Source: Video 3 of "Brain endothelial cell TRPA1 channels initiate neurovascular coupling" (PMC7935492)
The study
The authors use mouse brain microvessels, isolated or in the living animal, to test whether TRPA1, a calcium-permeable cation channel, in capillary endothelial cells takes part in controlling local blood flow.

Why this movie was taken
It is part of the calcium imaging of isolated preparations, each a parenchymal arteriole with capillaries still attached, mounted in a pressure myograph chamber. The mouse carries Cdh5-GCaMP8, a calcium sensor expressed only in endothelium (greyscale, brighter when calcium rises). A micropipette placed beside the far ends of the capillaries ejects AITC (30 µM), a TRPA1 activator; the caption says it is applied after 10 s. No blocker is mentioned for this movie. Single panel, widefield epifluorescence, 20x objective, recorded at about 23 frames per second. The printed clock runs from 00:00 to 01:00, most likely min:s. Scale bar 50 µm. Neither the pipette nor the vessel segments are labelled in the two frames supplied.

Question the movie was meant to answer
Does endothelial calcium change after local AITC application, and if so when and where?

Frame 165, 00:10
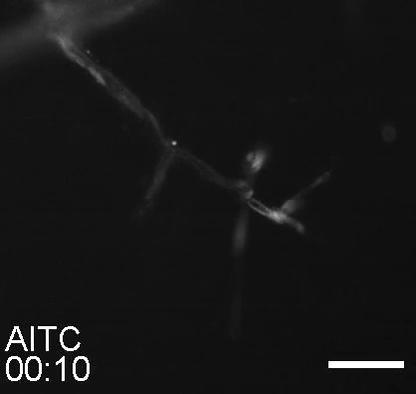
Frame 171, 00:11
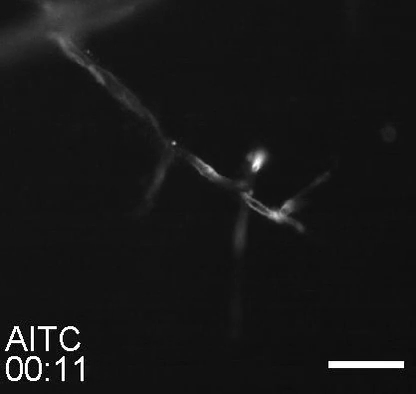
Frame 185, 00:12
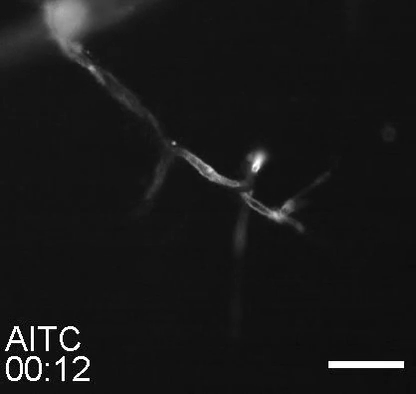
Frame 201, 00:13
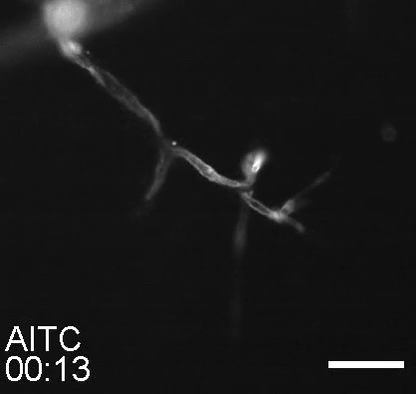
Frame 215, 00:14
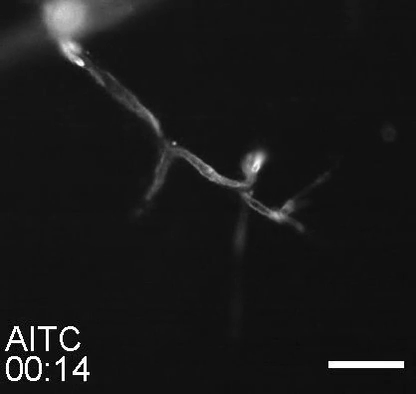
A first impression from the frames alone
The arteriolar end fires while much of the vessel between it and the active capillaries is still quiet. Seen: the arteriolar patch brightens strongly from about 11.2 s, roughly 2 s before the large rises on either side of the first branch point. About 100 µm between the sites holds only weak patches. Known: a fast electrical signal can cross endothelium without a calcium wave, but hyperpolarization alone is not expected to give such a large calcium rise. Inference: the arteriolar rise could be an electrically or mechanically triggered calcium response, early AITC arrival, or a coincident spontaneous event in a zone already flickering before AITC. A slow cell-by-cell relay alone does not explain the order.

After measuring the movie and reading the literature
Arteriole calcium rise skips the vessel between
In both preparations where it could be checked, about a second after a drug was puffed onto the far ends of brain capillaries calcium rose at the parent arteriole while part of the connecting vessel was still quiet, and then spread back down from the arteriole toward the wave coming up.

Untested first: these movies contain no voltage, no dye in the drug, and no Kir block or cut during calcium imaging. The order of calcium is measured; its cause is not. The count is small: 2 of 2 preparations with the arteriole in view, only one given AITC.

In Video 3 AITC reaches the capillary tips at 10.0 s, and calcium rises in the first transitional cell by 10.8 s. The next strong riser is not its upstream neighbour but a patch at the parent arteriole, about 145 um further on, at 11.2 s. The vessel just upstream of the first branch point reaches half-rise only at 13.1-13.3 s. At frame 185 the arteriole has gone from 66 to 160 grey, the vessel at (149,119) from 36 to 37. The reader's order is right; the lead is 1.4 s rather than 2 s, and the downstream side of the branch point is not equally late. A weak patch inside the gap even precedes the arteriole.

Below the arteriole, calcium runs downward, so two fronts approach each other. Video 5 (ATP, another preparation) shows both features: arteriole onset at frame 179, vessel 28-51 um away only at 217-229, with half-rises stepping down from the arteriole. A retrograde relay along the visible vessel cannot alone do this.

Motion, clipping and compression do not explain it. Under the TRPA1 blocker the on-response is absent in the same tree (0 of 1), but small late rises remain, one just after the pulse ends in both trials, so some flow sensitivity is open.

About 220-370 um/s fits the paper's fast vasodilator phase, not its 35 um/s calcium relay. Yet hyperpolarization alone is reported not to raise calcium in intact vessels (PMC12162255), so another step would be required. The main rival is the drug itself: the arteriole is only about 195 um from the tip, and dye travels 165-205 um upstream in 1.5-2 s. Against it, a nearer vessel responds later, and cutting the capillaries off abolishes AITC dilation (n = 7). A hidden branch is also possible.

The paper shows the lit arteriole in Fig 5A (+2 s) but draws no ROI there; its kinetics supplement covers capillaries only. Remote calcium rises during conduction have been argued for in muscle arterioles, so this is a new case of a known kind. Deciding test: dye with AITC in this geometry, with and without barium or a cut.

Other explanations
1. Direct AITC/ATP arrival (about 20%). FOR: the Video 3 arteriole is only ~195 um from the pipette tip drawn in Fig 5A; in Video 1 dye moves back upstream ~75 um at 1.2 s, 165 um at 1.5 s, 205 um at 2.0 s, and its arteriole is much farther away, so that control does not cover this geometry. AGAINST: the later vessel at (149,119) is nearer the tip (~125 um); dye slightly too slow; severing abolishes AITC dilation.
2. Hidden parallel vessel or drug-exposed branch at the arteriole mouth (about 18%). FOR: round defocused patch; in Video 5 the early patch also sits at another branch mouth. AGAINST: no loop visible.
3. Mechanical or flow response (about 10%). FOR: a spot at (50,8) brightens just after pulse end in Video 3 (f279-287) and under HC in Video 4 (f283-293). AGAINST: no on-response under HC, though nothing in Video 4 independently proves that the pulse was delivered; plain aCSF puffs did not change arteriole diameter (text).
4. Coincident spontaneous event (about 2%): patch flat before the pulse, locked in 2 of 2.
5. Optical, codec or motion artefact: rejected. Slow retrograde relay as the only mechanism: does not fit the order along the visible vessel in either preparation; survives only through rival 2.

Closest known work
Nearest opened: PMC12162255. It argues that conducted vasodilation in cremaster arterioles is regenerative and raises calcium at remote sites by something other than hyperpolarization. Same idea; differs: diameter-based, ACh, muscle arteriole. Left as new here: imaged out-of-order calcium at a brain arteriole after capillary stimulation, plus spread back down, in 2 preparations.
PMC7935492 (source, opened): same movie and a two-speed model; fast phase inferred from diameter, no arteriolar calcium timing.
PMC8861442 (review, passages opened): fast electrical conduction plus slower endothelial calcium wave; TRPA1 calcium reaches transitional and arteriolar endothelium in sequence. Differs: no skipping.
PMC4303742, PMC6971292 (openings in search results only, not opened): model of regenerative endothelial pulses; sphincter at the arteriole-capillary junction.
Unread leads from memory: electro-calcium coupling in brain capillaries; Uhrenholt 2007; Tallini 2007; Figueroa 2007. A direct precedent may exist there.

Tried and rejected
Motion/focus: shifts <=0.32 px. Codec: keyframes mapped; they do not make the patch or the gap. Glare: neck spots next to the patch, e.g. (62,36), are glare-contaminated; (80,60) rises later and outgrows any halo. First Video 5 kymograph had its background box on the ATP label, giving a false step at f277; redone with a clean box.
Results against the reading, kept: the weak early patch at (122,97) (f157) precedes the arteriole and could be early drug or mechanical arrival; the same site also rises during the pulse under HC (0.22 dF/F), though drift there began before the pulse. Under HC two other places show small late rises: 0.49 at 138 um and 0.19 at 151 um, from f277 on, and the (50,8) spot after pulse end, so 'no response under HC' holds for the on-response only. Videos 7/9 are patchy and noisy; not counted.

